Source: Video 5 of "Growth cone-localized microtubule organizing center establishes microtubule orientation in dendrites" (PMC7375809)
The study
The authors follow microtubules in the PVD sensory neuron of living C. elegans larvae as its neurites first grow out, and test how microtubule orientation in the dendrite is set up and what motor proteins contribute.

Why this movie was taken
It shows PVD during dendrite outgrowth in an unc-116(e2310) mutant, which affects kinesin-1, a motor that walks towards microtubule plus ends. EBP-2::GFP, tagged at its endogenous gene, binds growing microtubule plus ends, so each growing end appears as a small moving spot (comet). Cells outside PVD may also carry signal, and the paper notes unrelated gut granule signal in such images. Single grey panel, contrast apparently inverted (signal dark). Black lines outline the cell; printed labels mark the soma and the dendrite, and an arrow marks one labelled site in the soma. Anterior is presumably left, as in the paper's figures. The printed clock runs 0.0 to 30.0 s; the methods give 200 ms between acquisitions for EBP-2::GFP. No scale bar is visible.

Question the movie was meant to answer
Where do EBP-2 comets arise in this mutant neuron, and in which directions do they travel?

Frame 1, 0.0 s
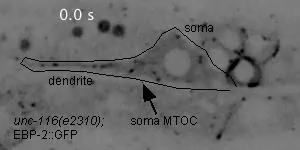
PVD is a sensory neuron extending its anterior dendrite, and its microtubules serve as the growing process's tracks and support. EBP-2 binds only the growing plus end, so a comet's travel reveals polarity: movement toward the soma means a plus end pointing to the soma, the minus-end-out arrangement typical of the wild-type PVD anterior dendrite. In wild-type PVD, other work places a microtubule-organizing centre (MTOC), carrying γ-tubulin on endosomes, near the advancing dendritic tip, where it sends most comets back toward the soma. Kinesin-1 probably helps keep that nucleating material distal, so the unc-116 mutant tests what happens when this motor is impaired.

Here the soma tapers into a dendrite that holds several EBP-2 spots and short streaks along its axis, with more puncta at the dendrite base and in the soma cytoplasm, near the arrowed site. The tip itself has no obvious cluster. The nucleus excludes EBP-2 and shows as a pale disc. Microtubules are therefore probably growing in both compartments, but one frame gives neither origin nor direction, and the MTOC label is the authors' reading. The large round bodies outside PVD are probably gut granules, and the intense rim behind the soma appears to belong to a neighbouring cell.

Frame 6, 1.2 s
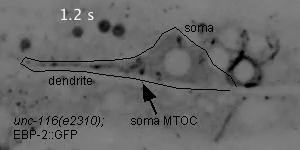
Growing plus ends turn over within about a second in this neuron, and the first interpretable motion in the dendrite runs away from the soma. EBP-2 signal in the proximal dendrite, first a diffuse streak, condenses into a compact spot that ends slightly nearer the tip. If these are one comet, the microtubule is plus-end-out, opposite to most wild-type anterior-dendrite microtubules. One short track among overlapping puncta is only tentative support. A more distal spot barely moves and weakens, so it could be a stalled end or a non-comet accumulation.

At the dendrite base, the spot seen at the start is lost, faint puncta persist, and a distinct one stands out near the arrowed site by 1.2 s. That would fit new growth there, but an end moving into focus would look the same. EBP-2 signal near the soma's apex extends inward beside the nucleus, while signal behind the nucleus lengthens and then fades, so growth also occurs elsewhere in the soma.

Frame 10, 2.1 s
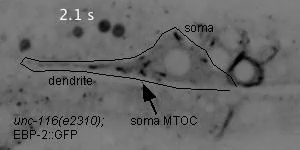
The labelled region at the dendrite base now behaves like a site from which plus ends radiate, which is stronger evidence than the single spot at 1.2 s. EBP-2 signal there elongates and splits: one comet leaves toward the nucleus while a second focus stays near the arrowed site. A neighbouring comet heads deeper into the soma, below the nucleus. On the other side, a faint streak sharpens and advances into the dendrite, and the comet ahead of it also creeps tipward. Both dendritic ends therefore appear plus-end-out, supporting the earlier tentative track, and no soma-directed comet is evident in the dendrite.

Clustered nucleation here would fit the authors' MTOC label, with the nucleating material probably stranded proximally when kinesin-1 is impaired, but older microtubules regrowing or crossing there could look similar.

The apex signal actually moves outward toward the cell edge, so the earlier inward extension was probably its trailing tail.

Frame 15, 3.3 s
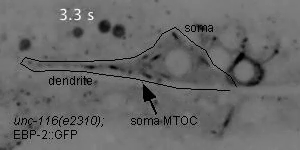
Plus ends keep diverging from the dendrite base, now along three clear paths, which strengthens the case that microtubules start or restart growth there. One EBP-2 comet runs toward the upper side of the nucleus, covering about half a nuclear diameter in 1.2 s. The focus near the arrowed site also slides into the soma along its lower side, so it was a growing end rather than the stationary source implied at 2.1 s. The deeper comet ahead of it dims, as expected if growth pauses or ends, or if it leaves focus.

In the dendrite, the proximal comet advances steadily tipward and the more distal one creeps the same way, confirming plus-end-out growth for at least the proximal microtubule. Behind them, a small EBP-2 spot appears just on the dendritic side of the labelled region. It may be a new comet, but it has barely moved. The impaired kinesin-1 probably leaves the nucleating material near the soma, though EBP-2 does not show that material directly.

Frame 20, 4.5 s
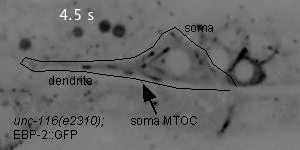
The dendrite base keeps sending plus ends into the soma, now with successive microtubules taking similar routes. The leading EBP-2 comet advances along the upper side of the nucleus, then seems to slow in the last 0.3 s. A second follows on a roughly parallel path and strengthens, while the lower comet travels deeper beneath the nucleus. Such repeated, diverging growth fits a local organizing site better than one chance regrowth.

A compact EBP-2 focus also emerges at the dendrite base, directly across from the arrowed edge, and intensifies almost in place from 4.2 to 4.5 s. It could be a microtubule just nucleated or rescued there, or an end growing along the viewing axis; its next movement should help decide.

In the dendrite, the distal comet continues slowly tipward. The proximal one also edges tipward but dims into a faint streak, probably because growth falters or it leaves focus. The small spot behind them still barely moves, so its identity as a new comet remains unproven. No clear soma-directed dendritic comet appears.

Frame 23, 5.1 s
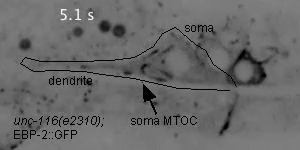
The compact EBP-2 focus at the dendrite base opens into a curved signal, which fits plus ends starting to grow away from this region. It stretches slightly by 4.8 s, then forms an arc by 5.1 s, with one arm leaning toward the nucleus and the other bending toward the arrowed edge. This argues against a single end growing along the viewing axis. It could be two or more diverging microtubules, or one end following a bent path, because separate comets are not yet resolved.

Earlier plus ends continue into the soma: the second upper comet creeps along the upper side of the nucleus, while two lower comets advance beneath it, the inner one sharpening. The leading upper comet dims after only a slight advance, and signal at the apex and behind the nucleus fades too. A small focus shift may contribute, so this is weak evidence for growth stopping.

In the dendrite, the distal comet edges tipward but fades. The spot nearest the base still hardly moves, so it is not yet an identifiable comet.

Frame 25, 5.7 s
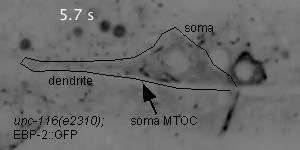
The dendrite base now looks more like an origin of separate microtubules. The curved EBP-2 signal resolves into a V: its vertex holds near the arrowed site, while the lower arm lengthens into the soma and becomes a distinct streak. The arm leaning toward the nucleus weakens without clear advance. This favours at least two diverging ends over one bent path, though only the lower one shows convincing growth.

Plus ends launched earlier keep growing. The inner lower comet covers roughly a third of a nuclear diameter beneath the nucleus in 0.6 s, the outer one follows, and the second upper comet also advances. The leading upper comet disappears while these neighbours stay sharp, so it probably stopped growing or left the plane individually.

In the dendrite, the spot nearest the base fades nearly in place, and the distal comet is barely detectable. Visible growth is therefore mainly soma-directed from the base, with no comet returning from the tip.

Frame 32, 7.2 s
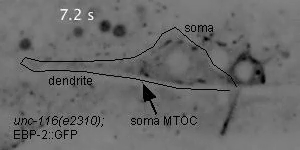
Plus ends launched toward the soma keep growing away from the dendrite base, while the labelled site itself stays occupied. The second upper comet advances steadily along the soma's upper side toward the apex. Beneath the nucleus, a comet appears behind it by 6.6 s and then moves rearward, with another trailing on the same path. The leading position is nearly a nuclear diameter beyond the front seen at 6.0 s, too far for the pace before and after. It is therefore probably a different microtubule, perhaps revealed by a slight focus change, since signal outside PVD changes too.

At the base, the V loses its long lower arm but keeps a short EBP-2 signal near the arrowed site. Persistence after earlier ends have left fits repeated initiation there, though no new departure is resolved. A spot near the soma's rear upper edge strengthens almost in place, so its direction is unknown. The dendrite shows no clear comet either way.

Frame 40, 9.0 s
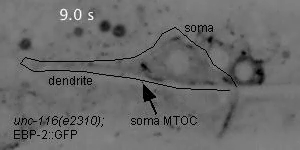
The labelled dendrite base launches another microtubule into the soma, giving the resolved departure that was missing at 7.2 s. The EBP-2 signal near the arrowed site sharpens, then splits by 7.8 s. The lower comet runs along the soma's lower edge, covering about half a nuclear diameter by 9.0 s while dimming. The upper focus intensifies by 8.1 s and stays at the base, edging only slightly dendriteward with a tail toward the soma. It may be an end starting to grow out toward the dendrite, or several ends crowded at one origin. Either way, an origin holding bright signal after a departure fits repeated nucleation, though rescue of existing microtubules remains possible.

Older plus ends continue rearward above and beneath the nucleus, mostly fading. The spot by the rear upper edge drifts slowly toward the apex and meets a rearward comet around 8.4 s, so soma microtubules are not all aligned away from the base. The dendrite is not entirely quiet: a faint comet along its middle moves tipward by about a third of a nuclear diameter, so some plus-end-out growth continues there.

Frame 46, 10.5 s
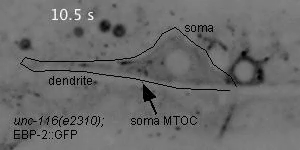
The dendrite base now sends a microtubule plus end into the dendrite itself, settling the question left at 9.0 s: the bright focus held at least two ends, one of them bound for the dendrite. By 9.3 s the EBP-2 signal splits near the arrowed site. The upper part stretches into a comet that runs along the dendrite's upper edge, covering roughly three-quarters of a nuclear diameter by 10.5 s and slowing near the end. This is the clearest plus-end-out growth so far, traceable back to the base.

The lower part stays behind and dims, then two small puncta occupy the region at 10.5 s. They may be new ends, continuing the repeated initiation, but neither has a direction yet. Farther out, the faint comet already moving along the middle of the dendrite brightens by 9.6 s and keeps growing tipward, by about another quarter of a nuclear diameter. No clear soma-directed dendritic comet appears.

A spot beside the nucleus stays put, so it is not an identifiable comet. Older soma comets largely fade.

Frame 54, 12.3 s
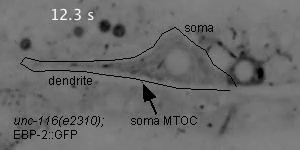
The microtubule launched from the dendrite base keeps growing into the dendrite, so its plus-end-out direction now rests on a sustained track. Its EBP-2 comet advances tipward by about another three-quarters of a nuclear diameter in 1.8 s, slower than its initial run, shrinking and dimming by 12.0 s. The comet ahead creeps tipward and then nearly stalls as a faint signal. No soma-directed dendritic comet is evident.

The two new puncta at the base also part. One moves dendriteward by about a quarter of a nuclear diameter, a slow but sustained plus-end-out track that begins at the arrowed region. The other draws out into a faint streak on the soma side by 11.1 s and fades, which would fit a departure the other way but is too brief to prove one.

Higher at the base, an end also appears to grow toward the nucleus: a punctum extends into a streak that reaches the spot beside the nucleus by 11.4 s, and an oblique streak remains there at 12.3 s. A microtubule deflected along the nuclear edge would fit, but two overlapping ends are possible.

Signal also extends along a process outside PVD toward the neighbouring cell, so it does not bear on PVD polarity.

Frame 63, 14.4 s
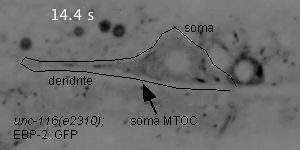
The dendrite base goes on feeding both compartments, though weakly. On its upper edge an EBP-2 comet, first faint at about 12.3 s, climbs along the soma's border toward the apex by roughly a third of a nuclear diameter and becomes a streak by 14.4 s. On its lower side, the end that set out dendriteward at 10.5 s continues to about half a nuclear diameter in all by 13.5 s, then dims and holds its place, as in a paused microtubule. Fresh signal at the arrowed site itself is low for now.

Growing plus ends also appear in the rear of the soma, far from the base. By 12.9 s EBP-2 signal emerges behind the nucleus, and three spots are distinct by 13.5 s. The two lower ones sharpen and advance rearward, while the one just behind the nucleus stretches but barely travels. None can be traced back to the base. They may be older microtubules growing into focus or resuming growth, or separate local initiations; signal in the neighbouring cell changes too, so a focus shift could contribute.

Farther out in the dendrite, both comets hold nearly still until about 13.5 s and then move tipward again as faint streaks, so plus-end-out growth pauses rather than ends. The oblique streak beside the nucleus fades without advancing.

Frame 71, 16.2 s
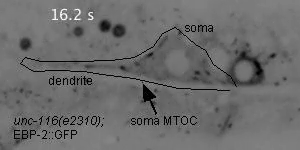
A stalled plus end near the dendrite base appears to resume growth toward the tip. The compact EBP-2 spot that strengthens by 15.0 s stands where the earlier base comet dimmed at 13.5 s, with faint signal there throughout, so it is probably the same microtubule rescued rather than a new one. It then creeps tipward by about one-sixth of a nuclear diameter by 16.2 s. Ahead of it, the older comet persists as a long faint streak whose front moves about a third of a nuclear diameter tipward and then slows. The farthest one advances almost half a nuclear diameter and becomes too faint to follow after about 15.6 s. Plus-end-out growth thus continues, with no clear soma-directed comet.

In the soma, the comet that left the base along the upper edge runs on toward the apex, covering more than half a nuclear diameter while stretching and fading. A second, brighter streak emerges behind it near the base by 15.9 s but has barely travelled, so successive ends may be taking the same route. The two rear comets move rearward, then dim, as expected if growth ends or they leave focus. A compact spot between them and the nucleus stays nearly still, so its direction is unknown. Signal behind the nucleus shifts toward the lower side, suggesting growth around the nucleus rather than only straight rearward.

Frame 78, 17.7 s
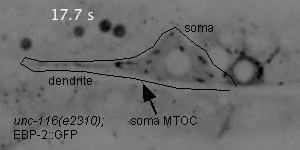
The dendrite base now feeds plus ends into the dendrite in succession. The comet that brightened at 15.0 s strengthens further and advances about another sixth of a nuclear diameter, and a second, starting just behind it at the base, follows slightly faster until the two nearly join as a bright head with a streaked tail. Farther out, the older comet resumes its tipward advance from about 16.8 s after a near halt. This strengthens the plus-end-out reading; no clear comet returns to the soma.

The bright upper-edge streak, almost stationary at 16.2 s, was also a growing end: it moves about a quarter nuclear diameter toward the apex, while signal ahead of it reaches the apex. Two fresh puncta appear at the base by 17.7 s, one shifting slightly nucleusward and the other, near the arrowed site, too new to have a direction. Renewed nucleation is probable, though a focus shift could contribute because signal sharpens in the neighbouring cell too.

Behind the nucleus's upper edge, a spot strengthens and creeps forward, against the flow from the base, so some soma microtubules probably have another origin or curve around the nucleus.

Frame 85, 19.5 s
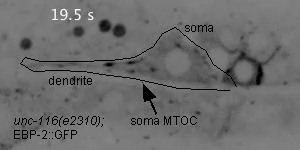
The dendrite base now grows microtubules in opposite directions at once, the clearest picture so far of a local origin. On its upper side, a new EBP-2 spot appears dendriteward of the punctum seen at 17.7 s by 18.0 s and runs tipward by about half a nuclear diameter. That punctum is a separate end: it remains visible beside the new comet at 18.3 s, shifts a little farther nucleusward and fades by about 18.9 s. Near the arrowed site, the other punctum also proves to be growing, moving about a quarter nuclear diameter toward the nucleus. A third spot on the lower side, just dendriteward of the site, barely moves.

In the dendrite, the paired comets merge into one bright signal that advances roughly a third of a nuclear diameter, so plus-end-out growth continues. Farther toward the tip a faint spot sharpens by 19.2–19.5 s, but it has no firm direction yet.

The end above the nucleus creeps forward and outward, then dims, supporting growth not directed away from the base. Apex and rear comets fade while those at the base stay sharp, probably through growth arrest or departure from the plane.

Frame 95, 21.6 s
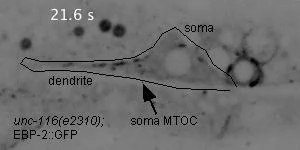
The dendrite now shows mixed microtubule polarity: plus ends still grow tipward, but some grow back toward the soma. Well out in the distal half, the EBP-2 spot that sharpened by 19.5 s moves about one-sixth of a nuclear diameter somaward by 21.3 s, while a fainter end just nearer the soma creeps tipward toward it. On the proximal dendrite's lower side, another small spot, faint at 19.5 s, sharpens and moves about one-fifth of a nuclear diameter somaward. Both are slow minus-end-out candidates with untraced starts. The distal one could come from residual nucleation nearer the tip or from regrowth of an older microtubule.

The lower-side spot I called barely moving is also a growing end: it runs nearly half a nuclear diameter somaward to the arrowed site by about 20.4 s, then fades. It began dendriteward of that site, so initiation is probably spread over the dendrite base rather than confined to one point.

The upper-side comet advances half a nuclear diameter tipward, and the merged pair ahead separates again as it advances. Behind them, oblique signal at the base condenses by 21.0 s and edges tipward, fitting continued initiation. A streak strengthening above the nucleus has no clear origin.

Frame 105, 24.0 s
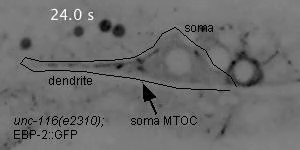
The dendrite base launches another round of plus ends in diverging directions, again fitting a persistent local origin. The EBP-2 focus that had begun edging tipward covers about a third of a nuclear diameter by 22.2 s, confirming it as a plus-end-out comet. Another comet appears at the upper edge near the base and climbs toward the soma apex, becoming a fainter streak by 24.0 s. Between these paths, a bright focus appears by 22.8 s and stays almost in place, then gains a second spot below it, resembling the earlier V before its lower arm grew out. New initiation is probable, but neither spot has a direction yet.

The lower-side dendritic comet creeps farther somaward, modestly supporting mixed polarity, until it meets the tipward comet. The bright spot left there at 24.0 s could be either end. In the distal half, the opposing faint ends meet at about 22 s; signal then edges somaward from that point, probably the somaward end continuing. A second distal spot appears still nearer the tip by 22.5 s but has barely moved.

Behind the nucleus, a comet shifts about a third of a nuclear diameter forward toward the apex, another sign that soma microtubules do not all point away from the base.

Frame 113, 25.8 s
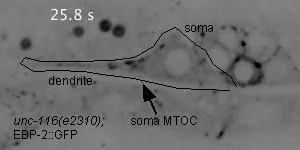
The dendrite base converts its latest round into at least one plus-end-out microtubule. It is the lower of the two EBP-2 spots that grows: it crosses obliquely to the dendrite's upper side and runs tipward by about half a nuclear diameter, drawing a long tail back to the base at 24.9 s and leaving a separate spot just behind it by 25.2 s. The upper focus shifts slightly somaward by 24.3 s, then stays at the base and fades into a short streak along the upper edge. My comparison with the earlier V therefore fails in direction: here the lower end entered the dendrite, not the soma.

Ahead, the bright spot left at 24.0 s advances about a third of a nuclear diameter tipward, identifying it as the plus-end-out comet. The lower-side somaward comet cannot be recovered after their encounter. Nearer the tip, however, the spot that had barely moved now travels about a quarter of a nuclear diameter somaward, so minus-end-out growth no longer rests on short proximal tracks.

The upper-edge comet condenses and continues toward the soma apex. Behind the nucleus, spots change without a clear direction. A strong focus arises in the neighbouring cell, so it says nothing about PVD.

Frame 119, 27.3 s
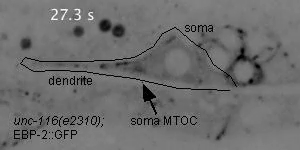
The dendrite base keeps supplying plus ends to both compartments. In the dendrite, the leading EBP-2 comet advances tipward by about a third of a nuclear diameter. The comet launched in the last round follows, lengthening into a streak that includes or overlaps the one behind it, so plus-end-out growth continues along a shared path. In the soma, the upper-edge comet travels about two-fifths of a nuclear diameter toward the apex, drawing out into a fainter streak. Behind it, faint signal extends from the base along the same edge by 26.4 s, which may be the focus left there growing into the soma, though it fades before giving a clear track.

Nearer the tip, the somaward comet sharpens at 26.1–26.4 s, slows and fades by 27.3 s. Closer to the soma, another faint spot appears at about 27.0 s, too new to have a direction.

Fresh puncta appear around the base by 26.4 s, then blur into a patch on its lower side. Renewed initiation is probable, but none has shown a direction.

Spots behind the nucleus fade abruptly by 27.0 s, just as many structures in the neighbouring cell change together, so a focus shift is more likely than simultaneous growth arrest.

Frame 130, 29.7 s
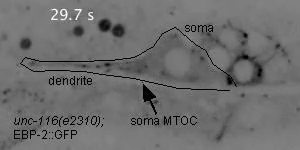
Mixed polarity recurs in the distal dendrite: another plus end there grows back toward the soma. The faint EBP-2 spot I left without a direction at 27.3 s sharpens and moves steadily somaward by about a quarter of a nuclear diameter, the clearest of the somaward tracks. Like the earlier ones it begins well beyond the base, so these minus-end-out microtubules could come from residual distal nucleation or regrow from older ones. It could also be an earlier somaward end reappearing farther along. Faint signal near the tip by 29.7 s has no direction and cannot be linked to it.

Most growth is still plus-end-out. The leading comet only creeps tipward and dims, while the streaked signal behind condenses and advances over half a nuclear diameter, closing on it. The patch at the base stretches and breaks into faint puncta, consistent with further departures, though none is clearly tracked. In the soma, the upper-edge comet reaches the apex and fades, probably ending growth at the cell edge.

Across the movie, the dendrite base is the main apparent origin, feeding both compartments, while a slower somaward minority recurs in the distal dendrite from about 19 s.

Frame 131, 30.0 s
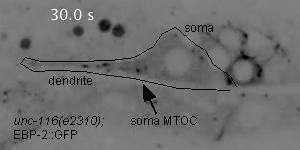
The dendrite base appears to start another round of growth as the movie ends. A compact EBP-2 focus strengthens within 0.3 s where only faint signal lay, just dendriteward of the arrowed site. Earlier foci arising this way often became comets, so nucleation or rescue is probable, but this one has no direction yet and could have entered focus.

In the dendrite, opposite polarities persist side by side. The distal comet sharpens and edges farther somaward, modestly supporting a minus-end-out microtubule, while the brightest comet edges tipward toward the nearly stationary one ahead. Both steps are under a tenth of a nuclear diameter, so they count mainly as continuations of existing tracks.

The movie therefore answers its question with repeated initiation around the dendrite base, mostly plus-end-out dendritic growth and a somaward minority. Kinesin-1 impairment probably leaves nucleating material proximal, though EBP-2 cannot show that material or separate nucleation from regrowth.

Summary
PVD builds its dendrite around microtubules, and EBP-2 marks their growing plus ends, so comet travel reports polarity. In this kinesin-1 mutant, plus ends repeatedly emerged around the dendrite base, near the arrowed site, and grew into both compartments. From 2.1 to 9.0 s most clear departures entered the soma, passing above and beneath the nucleus; a V of diverging ends formed at 5.1–5.7 s. The dendrite dimmed from about 6 s, holding only a faint tipward comet from 7.2 s, until a bright end left the base at 9.3 s. Two further ends left between 10.5 and 14.4 s, one into the dendrite and one along the soma's upper edge. From 15.0 s successive ends grew tipward to the close, while others still entered the soma. Somaward growth in the dendrite was a slow minority: one proximal track (about 20–22 s) and several distal ones (about 19–22, 22–27 and 27–30 s). Wild-type PVD keeps its organizing centre near the growing tip (PMC9714909), so kinesin-1 impairment probably leaves nucleating material proximal, though EBP-2 does not show that material.

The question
The movie answers partly: direction is fairly clear, origin less so. Comets arise mainly around the dendrite base, spread over a small region rather than one point. From there they diverge into the soma (2.1–5.7 s, 7.8–9.0 s, 12.3–17.7 s, 21.9–28 s) and into the dendrite (1.5–5 s, 9.3–13.5 s, 15.0–22 s, 24.0–30.0 s). Most dendritic comets are plus-end-out, as reported for dendrites of other neurons in this mutant (PMC3591006). The companion wild-type recording shows the reverse layout: comets fan out from near the tip, with long runs toward the soma. The somaward minority here begins well short of the tip, so no tip centre is apparent. Repeated, diverging departures support the authors' soma MTOC label, and the companion GIP-2 recording of this mutant shows a bright focus staying in the soma for about four minutes. EBP-2 alone cannot separate nucleation from rescue or from ends entering focus, and one cell per recording cannot show that kinesin-1 impairment is the cause.

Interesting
First, output from the base seems to shift from mainly soma-directed before about 9 s to more dendrite-directed after 15 s, although neither direction ever stops. The nucleating material may move or reorient, or focus may have drifted. My confidence is low; longer volumetric imaging with tagged γ-tubulin and an endosome marker would test it.

Second, some soma plus ends behind or above the nucleus grow forward or toward the apex (9.0, 17.7–19.5, 24.0 s), against the flow from the base. A second origin or curved microtubules could explain this. I am moderately sure of the motion, not of its cause; tracking regrowth after local laser severing or cold depolymerization would locate the origins.

Third, dendritic ends grow in a stop-and-go way. The end that left the base at 9.3 s ran about one and a half nuclear diameters, nearly halted at 12.6–13.8 s, moved on, slowed again at 15.3–16.8 s and then advanced another half diameter. Two others stalled at 11.7–13.5 s and 13.5–14.7 s before moving on. Rescue after a pause, limited tubulin supply, or tilt out of plane could contribute. Confidence is moderate; calibrated kymographs in mutant and wild type, with labelled tubulin, would test it.

